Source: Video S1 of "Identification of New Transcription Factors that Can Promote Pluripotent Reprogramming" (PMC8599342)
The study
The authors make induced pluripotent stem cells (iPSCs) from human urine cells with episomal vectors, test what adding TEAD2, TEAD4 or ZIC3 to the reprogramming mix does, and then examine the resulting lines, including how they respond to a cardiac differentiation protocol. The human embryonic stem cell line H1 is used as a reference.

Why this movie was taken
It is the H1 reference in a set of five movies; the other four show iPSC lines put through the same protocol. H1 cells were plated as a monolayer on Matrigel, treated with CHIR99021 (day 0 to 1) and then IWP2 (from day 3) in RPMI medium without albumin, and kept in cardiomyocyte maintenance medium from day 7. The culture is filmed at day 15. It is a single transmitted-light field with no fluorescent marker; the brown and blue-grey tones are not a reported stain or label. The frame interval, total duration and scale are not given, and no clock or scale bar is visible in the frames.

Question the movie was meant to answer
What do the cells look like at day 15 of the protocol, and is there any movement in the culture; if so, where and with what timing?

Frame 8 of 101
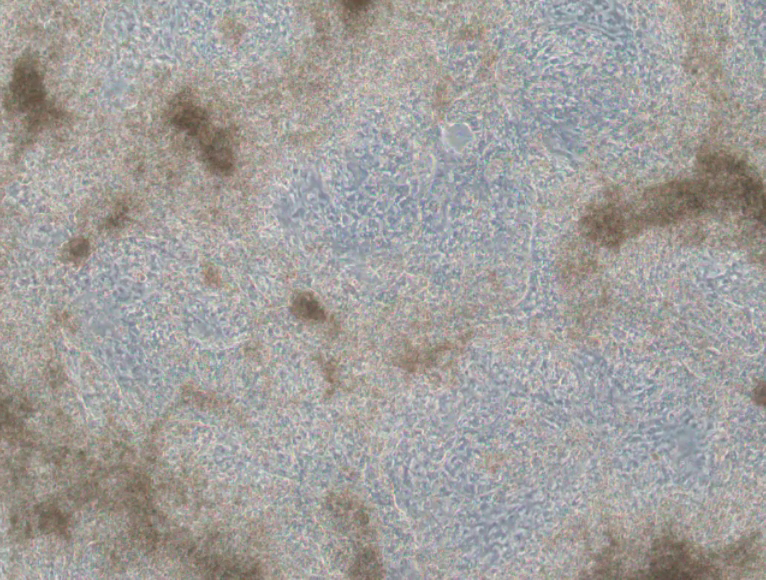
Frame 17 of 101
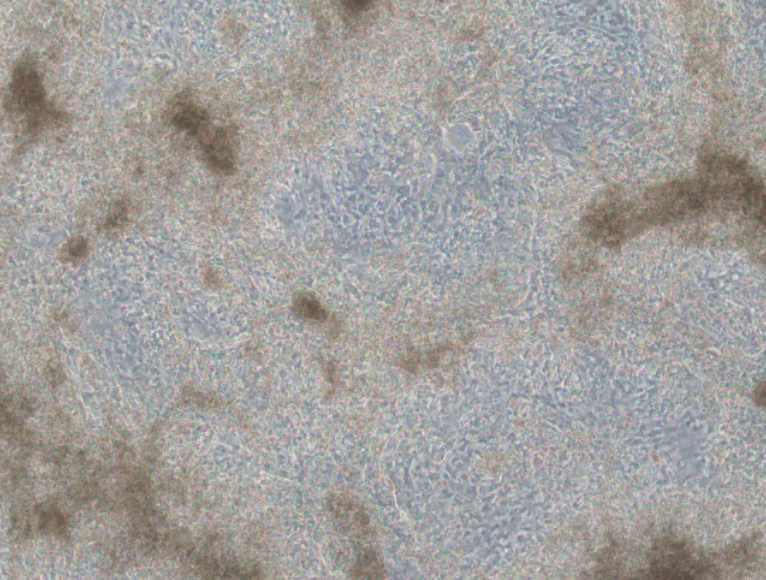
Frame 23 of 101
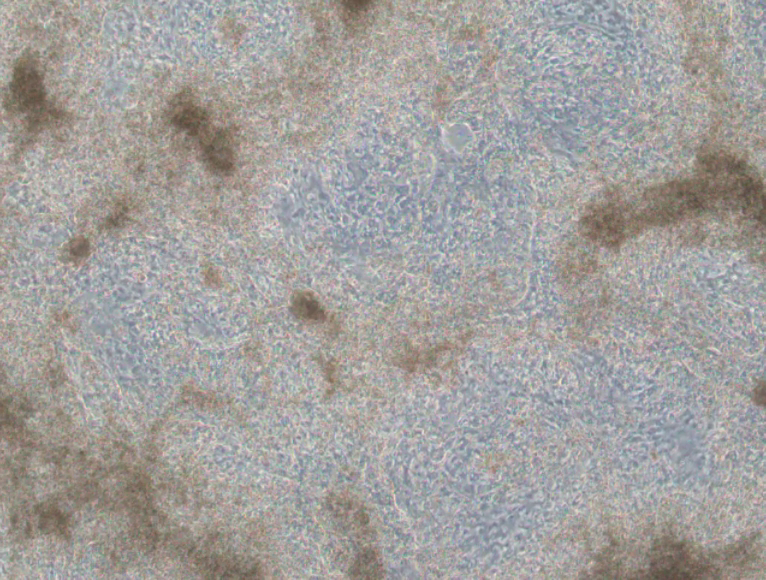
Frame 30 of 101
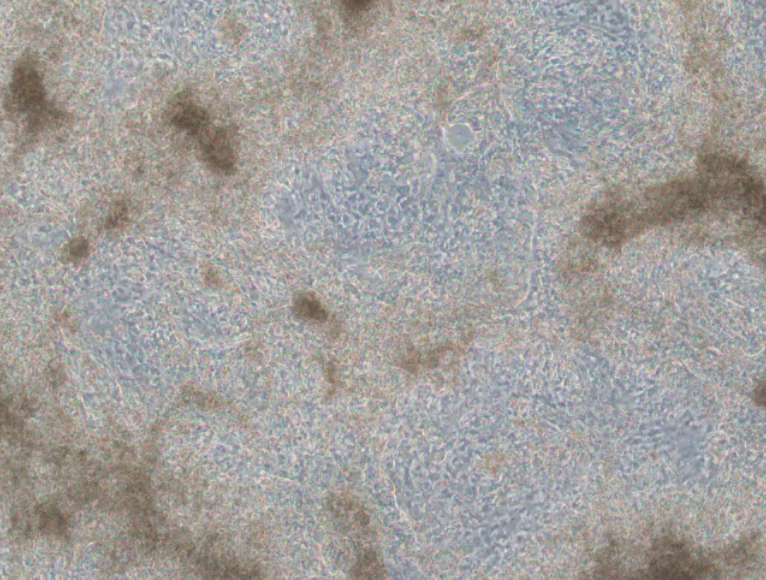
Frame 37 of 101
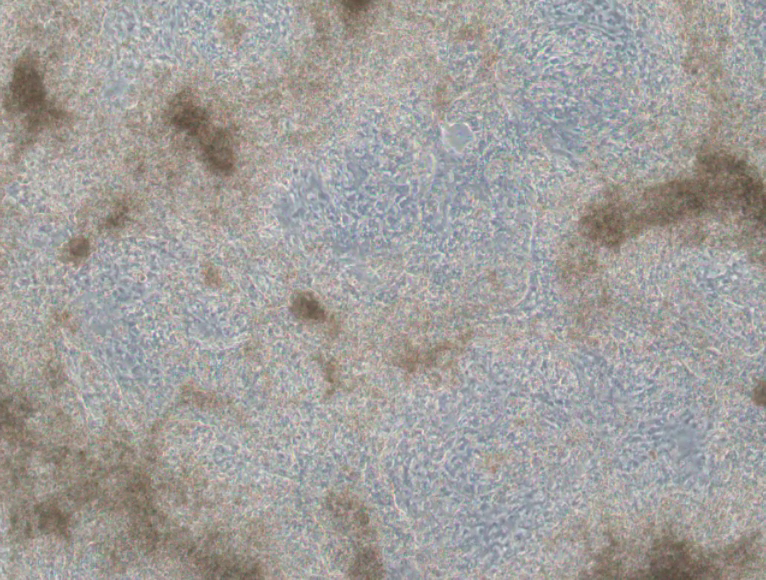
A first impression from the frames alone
Regional movements follow one another and fill the whole beat cycle, leaving no shared diastole. Seen: in the second beat the central clump jumps at frames 20-21, the tissue near the faint small clump is most compact near frame 24, the centre near 25 and the near end of the ridge near 28. The flat sheet snaps back at 28-30, and the rounded clump band then steps outward to its widest at 33, just before the next central jump. The same order returns in all seven beats, and the sheet as a whole never rests. Known: a sheet of coupled cardiomyocytes paced slowly from one focus usually shows a common quiet interval. Inference: a fast pacemaker with slow mechanical spread would give this pattern, and so would a wave that circulates and re-enters. The last movement of one beat leads directly into the first of the next, so re-entry deserves a test, but displacement alone cannot separate the two.

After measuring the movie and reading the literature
A heart-cell sheet that never rests together
In this one dish of beating heart cells, different regions move one after another so that the filmed field is never still as a whole; beats that overlap could explain it, but a circling wave has not been ruled out.

What makes this H1 sheet keep moving cannot be settled from the movie. There is no electrical or calcium signal, no frame rate, and the one mechanical test I could run split, one template beat for and one against.

What is seen is solid. A slowly beating sheet contracts, relaxes and waits. This field does not wait: in 7 of 7 cycles the slowest moment is still 0.53-0.64 of that cycle's median speed. Folded over beats, speed falls only to 0.76 of maximum and strain rate to 0.63. A synchronous version of the same motion would almost stop (0.07 against 0.44). The first reader's sequence is partly right: the lower sheet snaps back at frames 27-30 and the rounded clump steps at 31-33, but the central clump moves at 18-20 and 26-27, not 20-21. A missing tick about every ten frames exaggerates some jumps.

The other four movies set limits. TEAD2 and TEAD4 sheets, which beat rarely, are truly still between beats (0.05). UiPSC and ZIC3 sheets, which beat fast, have no clear pause but slow more than H1 (0.30 and 0.31). These are single fields, one per line, so nothing follows about the lines.

The simplest cause is overlap: a new beat starts before the last has crossed the field and relaxed. One TEAD4 beat keeps its field moving for about 28 frames, and repeating it at the H1 interval removes the rest as in H1 (0.52-0.53). Repeating the TEAD2 beat does not (0.05-0.06); it spreads over only about four frames, although that recording holds still and then jumps, so it may be damaged. Overlap therefore needs slow spread or relaxation as well as a short interval, and I did not measure these independently in H1.

Re-entry is neither needed nor excluded. Horizontal motion shows no rotation on 6 of 6 paths while a synthetic rotor is detected; vertical motion is ambiguous. Strain singularities lie mainly where the signal vanishes. Displacement lag failed to recover the known TEAD4 front, so I claim no wave speed. A loop outside the field was not filmed.

The paper's searched text says only that cells contract, and Fig 4 shows no motion. The nearest work I opened, PMC7511828, already shows mechanical order differing from electrical order; multiphasic contraction (PMC9299844) and spontaneous re-entry (PMC4452796; PMC7070090) are also known. What remains is a measured instance, and a caution: whole-field video of this culture offers no resting reference image.

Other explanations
1. Re-entry in or beyond the field, ~25%. FOR: regular beat (n=6 intervals); x-displacement lags ~0.48 cycle left to right in both halves. AGAINST rotation inside the field: x-displacement winding is 0 on 6 of 6 rectangles while a synthetic rotor gives -1. Not decisive: y-displacement winding changes with the rectangle (-1 to 2), and 41 strain singularities sit mainly on low-amplitude nodes where shortening and passive stretch swap sign. The rest of the well was not filmed.
2. Near-simultaneous activation with uneven, multiphasic contraction on a rigid dish (PMC9299844), ~17% as main cause. FOR: strain is a patchwork of timings. AGAINST as general rule here: S4 has an ordered mechanical onset front. Not tested in S1 electrically.
3. Camera, codec or noise, ~2%. AGAINST: S3 and S4 are still by the same method; S1 phases reproduce.
4. Independent clusters, ~1%. AGAINST: one period fits the field, median strain R2 0.95.

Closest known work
NEAREST: PMC7511828 (opened by passages), hiPSC-CM sheets with field potential plus motion vectors. Excitation crosses in one direction, but contraction starts at several sites and relaxation at the centre. Same: regional mechanical sequence. Differs: 44-70 days old, conduction 0.19-0.23 m/s; no lost common rest in the passages I read.
PMC9299844 (opened by passages): multiphasic contraction on rigid dishes with identical action potentials. Same: mixed shortening and stretch. Differs: local twitch shape, not a field that never rests.
PMC4452796 (opened by passages): rat monolayers on glass, calcium-mapped spontaneous re-entry (period 255 ms), high-frequency episodes then counted in phase-contrast video.
PMC7070090 (opened by passages): spontaneous re-entrant waves up to 4 Hz in hiPSC-CM rings; closed-loop geometry and calcium imaging.
PMC5339708 (opened by passages): hESC-CM monolayer conduction ~35 mm/s at day 18.
PMC6004038 (opened by passages): HL1-6 cells, ~41 mm/s and spontaneous re-entry.
LEFT AS NEW: only the measured absence of a shared mechanical rest over seven cycles in one H1 field, and its absence from the two slow movies.

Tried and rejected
Strain-phase singularities as rotors: 41, mainly on low-amplitude nodes. Displacement lag as wave direction or speed: failed the S4 check. Variance split as evidence for no rest: S4 rests and has a similar split. Overlap as a general consequence of a short interval: the S3 beat contradicts it. Beats per minute: frame rate unknown. Single-frame jumps: many fall on the missing tick. Active versus passive strain by skewness: mostly too small.

